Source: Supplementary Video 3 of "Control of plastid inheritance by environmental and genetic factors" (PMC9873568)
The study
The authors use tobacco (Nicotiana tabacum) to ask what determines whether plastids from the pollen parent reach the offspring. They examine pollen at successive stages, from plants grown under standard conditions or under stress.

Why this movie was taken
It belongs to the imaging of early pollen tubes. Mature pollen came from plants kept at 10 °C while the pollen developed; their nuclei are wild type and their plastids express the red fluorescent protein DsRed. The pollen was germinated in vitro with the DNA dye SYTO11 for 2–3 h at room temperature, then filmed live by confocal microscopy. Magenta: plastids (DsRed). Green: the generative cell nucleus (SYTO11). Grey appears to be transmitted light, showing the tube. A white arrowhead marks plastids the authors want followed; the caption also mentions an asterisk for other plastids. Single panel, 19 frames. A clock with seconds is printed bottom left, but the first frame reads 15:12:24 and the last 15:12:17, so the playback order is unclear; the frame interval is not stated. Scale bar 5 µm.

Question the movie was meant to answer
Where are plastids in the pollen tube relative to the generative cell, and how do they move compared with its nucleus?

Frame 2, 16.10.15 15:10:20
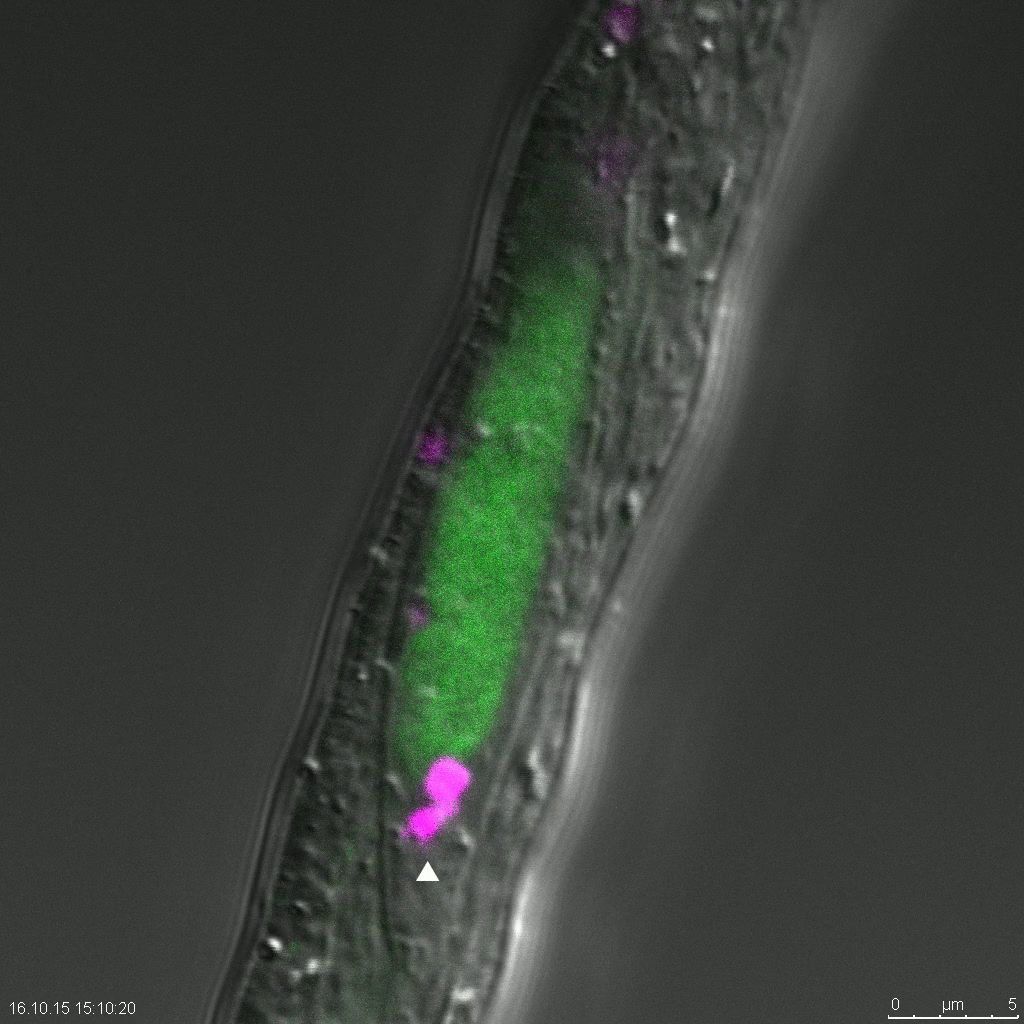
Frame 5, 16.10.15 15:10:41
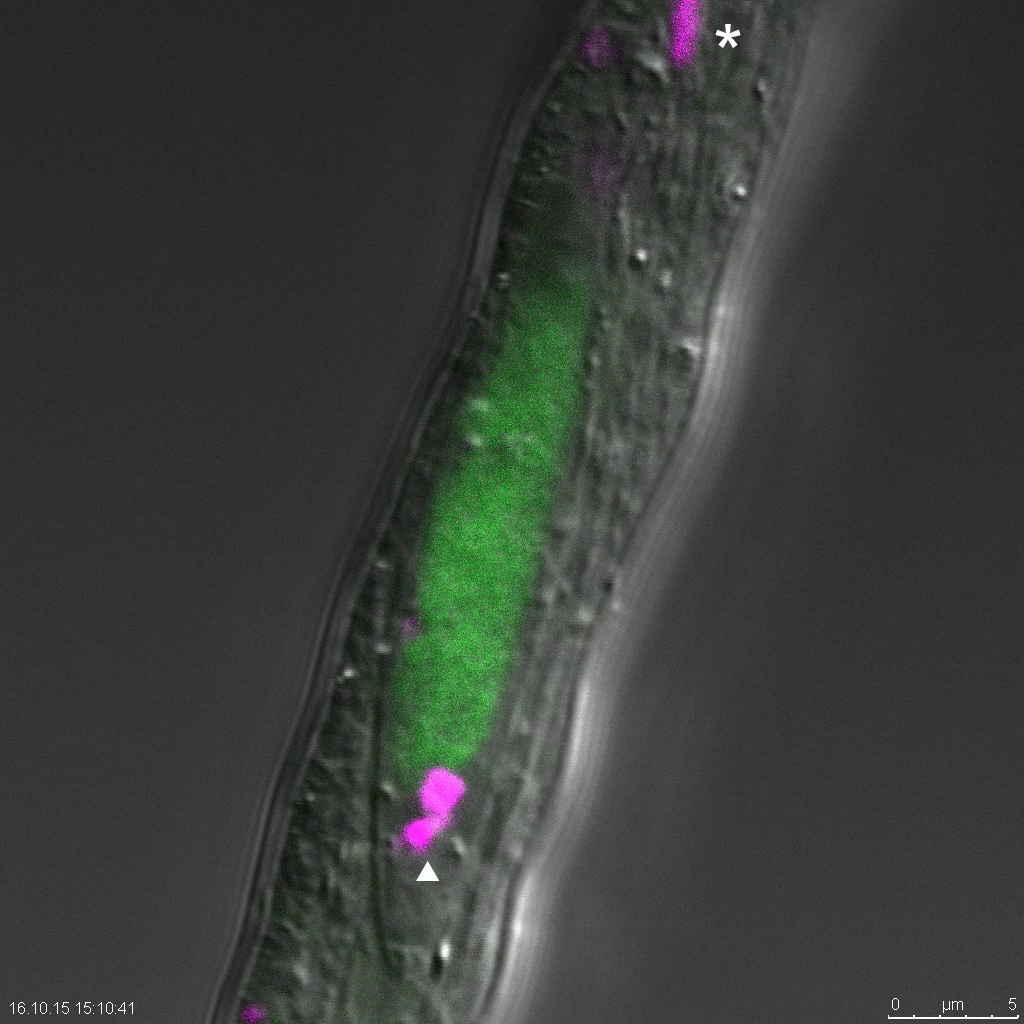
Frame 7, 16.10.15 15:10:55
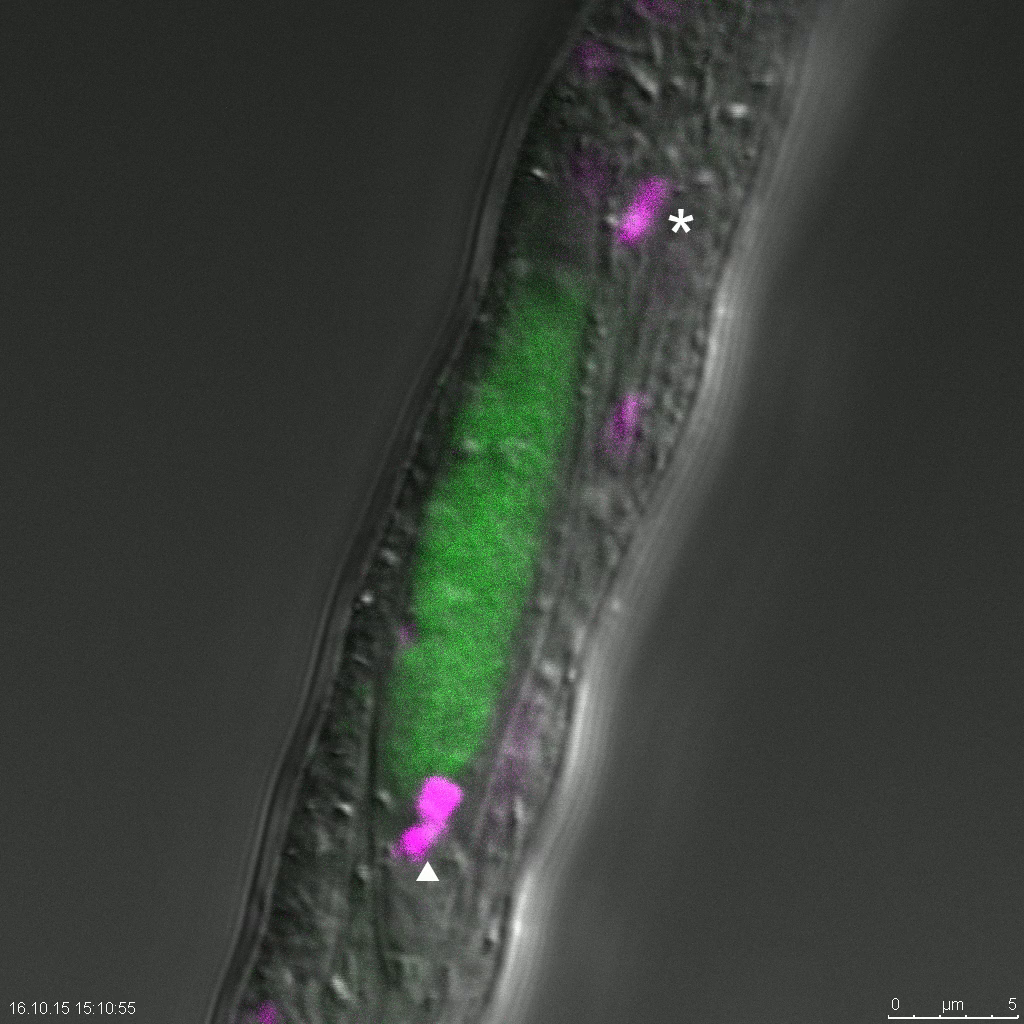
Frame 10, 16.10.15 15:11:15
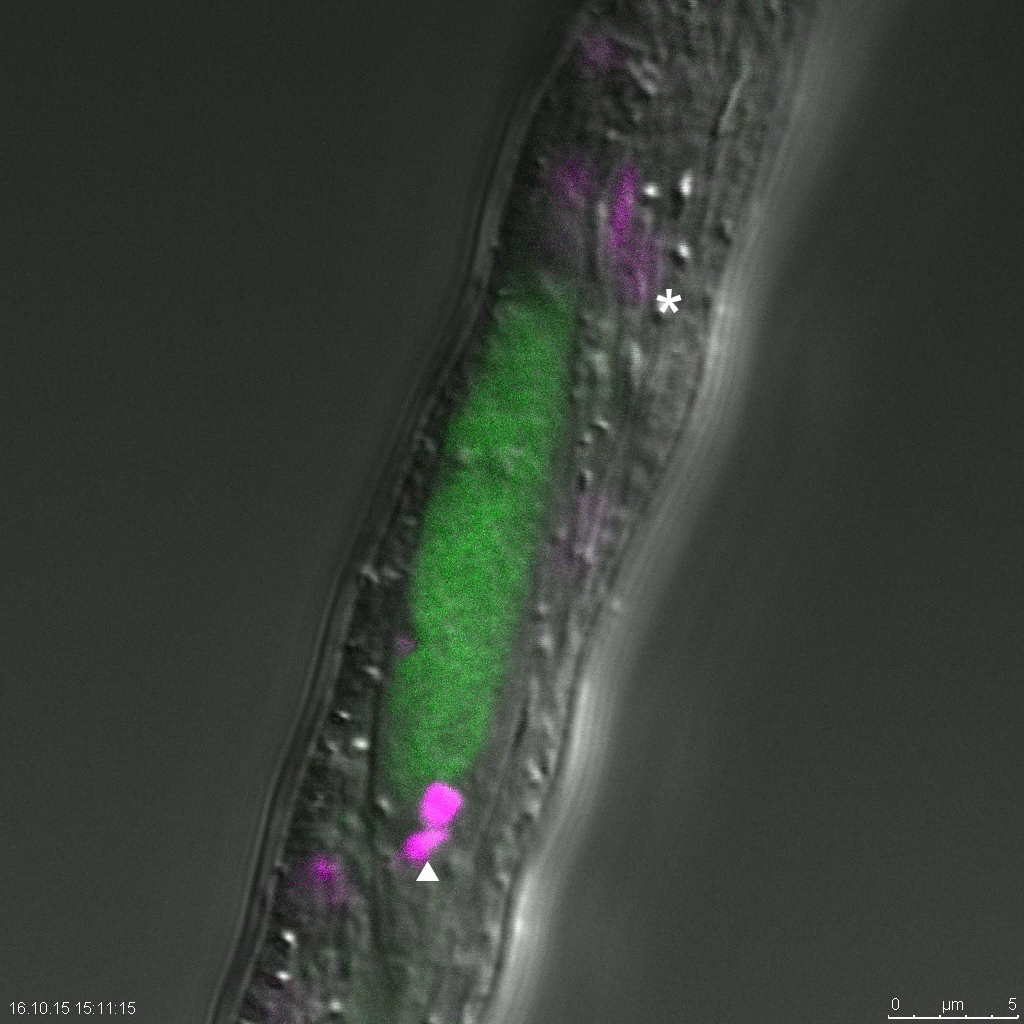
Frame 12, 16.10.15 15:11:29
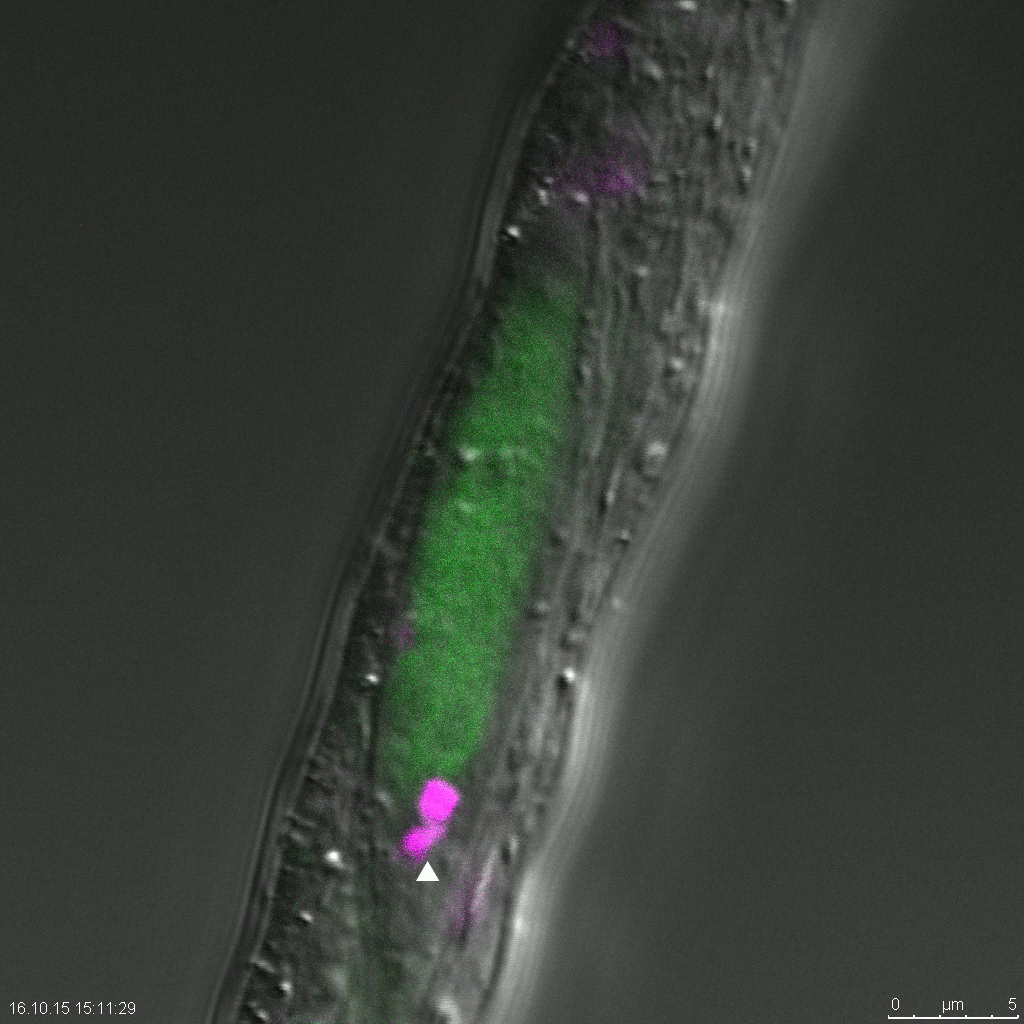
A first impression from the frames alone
Arrowed cluster and flank plastid, 6-7 µm apart, move as a rigid set with the generative nucleus through an advance, a retreat and a second advance. Seen: the cluster and flank plastid each advance about 1 µm by about 15:11:15, retreat about 0.8 µm by 15:11:57, then advance again to the last clock time (frame 1, 15:12:24). By eye, their mutual spacing stays constant to about 0.2 µm while side-lane plastids pass at about 0.5-0.8 µm/s. Inference: two separated plastids keeping fixed spacing through reversals is hard to get from independent tethers in a streaming cytoplasm, so both are probably inside the generative cell. In chilled tobacco that would mean plastids escaped the usual exclusion at first pollen mitosis. A firm external tether is not excluded.

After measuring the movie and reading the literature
Plastids ride with the pollen generative cell nucleus
In one chilled tobacco pollen tube, two separate plastids beside the generative cell nucleus shift back and forth with it by about one micrometre, but a third plastid just outside the outline the authors drew does so too, so moving together does not by itself prove that a plastid is inside the cell.

The test that matters most could not be run: no membrane marker or z-stack exists for this tube, and no control tube was filmed for us. The one specificity test available came out against the first reader's reasoning, as explained below. All of this is one tube.

In a tobacco pollen tube the generative cell, which makes the sperm, lies inside the larger vegetative cell, and plastids are normally kept out of it. The authors report that chilling lets more in.

What is seen is sound. The nucleus moves 1.07 µm one way, 0.82 µm back, then 0.67 µm forward. The faint flank plastid, found in 18 of 19 frames, follows it with r 0.98 even in a search window that ignores the nucleus. The arrowed cluster follows step by step with r 0.98, though only 0.91 overall. The tube walls stay still within 0.15 µm, by a measurement that recovers imposed shifts. The one streaming plastid tracked reaches 0.5 µm/s, ten times the nucleus's fastest step, but slows to about 0.1 µm/s near the upper pole. The cluster-to-flank spacing is not fixed: it falls from 7.17 to 6.80 µm as the cluster dims.

Does this put both plastids inside? Probably, but not because they move together. Of two further dim plastids beyond the upper pole, A also follows the nucleus along the tube (r 0.98, frames without overlap) while wandering 1.2 µm sideways; B follows loosely (r 0.59), no better than noise windows can give. The authors' figure draws both outside the membrane, A right at its tip (by eye). Either the cell reaches further than drawn, which is plausible because generative cells carry projections, or an outside plastid can be coupled to it. Better evidence for the flank plastid is position: it rests in a nuclear notch, inward of a faint line continuous with the visible cell boundary. Enclosure, entry route and any effect of chilling remain untested here.

The source paper already states the main claim in this video's caption and counts inclusion in 56/119 chilled against 11/61 control tubes, unblinded. In what I read it does not mention the flank plastid, reversals, spacing or A. Back-and-forth transport of male germ cells is known in Arabidopsis. The other two movies show grains, not tubes.

So the result is largely the authors' own, with a modest caution from a single plastid that co-movement alone is weak evidence for enclosure.

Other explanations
1. External tether to the generative cell surface or its microtubule cage: about 25-30% for the flank plastid. For: A, drawn outside, co-moves. Against: flank position inward of the line and no sideways wander. Untested: membrane marker.
2. A slow local cytoplasmic body moving together, whatever is inside the cell: about 15%, overlapping rival 1. For: A follows, and B, about 9 µm beyond the pole, moves to and fro about one frame ahead (lag-1 r 0.88, frames 2-15). Against: B's residual range is 1.84 µm and r only 0.59 overall, no better than empty windows; other plastids stream past.
3. Stage or sample drift: under 3%; walls do not move.
4. Flank spot is overlay bleed or noise: under 5%; 18 of 19 frames, against 0-1 of 19 in four comparison windows.
5. Tracker following the nucleus by construction: rejected for the flank by the fixed window.

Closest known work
Nearest: PMC9873568 (opened, source). Same tube, same co-movement argument and inclusion claim. Left as new: the tracks, the unmarked flank plastid, and one co-moving plastid outside the drawn outline.
PMC7921805 (opened): Arabidopsis sperm cells move forward and backward with pauses at about 10 nm/s; no plastids.
PMC11211427 (opened): the Arabidopsis vegetative nucleus moves both ways, an order of magnitude slower than streaming; no plastid inclusion.
PMC10363056 (opened): generative cells have cytoplasmic projections at one or both ends; a possible explanation for A, no plastid tracking.
PMC12079397 (opened): review; plastids rarely observed in generative cells.
PMC13716928 (not opened, search abstract only): low temperature raises paternal plastid transmission.

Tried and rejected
Stage drift: rejected. Earlier patch registration of the walls was unusable because granules dominated it (r 0.5-0.9). Cluster shortening as real migration: not accepted, as brightness falls with it. B as a rigid rider: rejected. Guided-tracker effect on the flank: rejected.
Weak points kept: A is overlapped by streaming plastids in frames 12, 13, 16 and 17; leaving these out gives r 0.98, but its identity across the gaps is not certain, and its residual (0.11 µm) and slope (1.25) are worse than the flank's. Outline coordinates in Fig. 2d were read by eye. A census of other magenta spots gave 30 detections over 19 frames; I did not link these into separate plastids, so there is no count of free plastids beyond the asterisk one tracked.

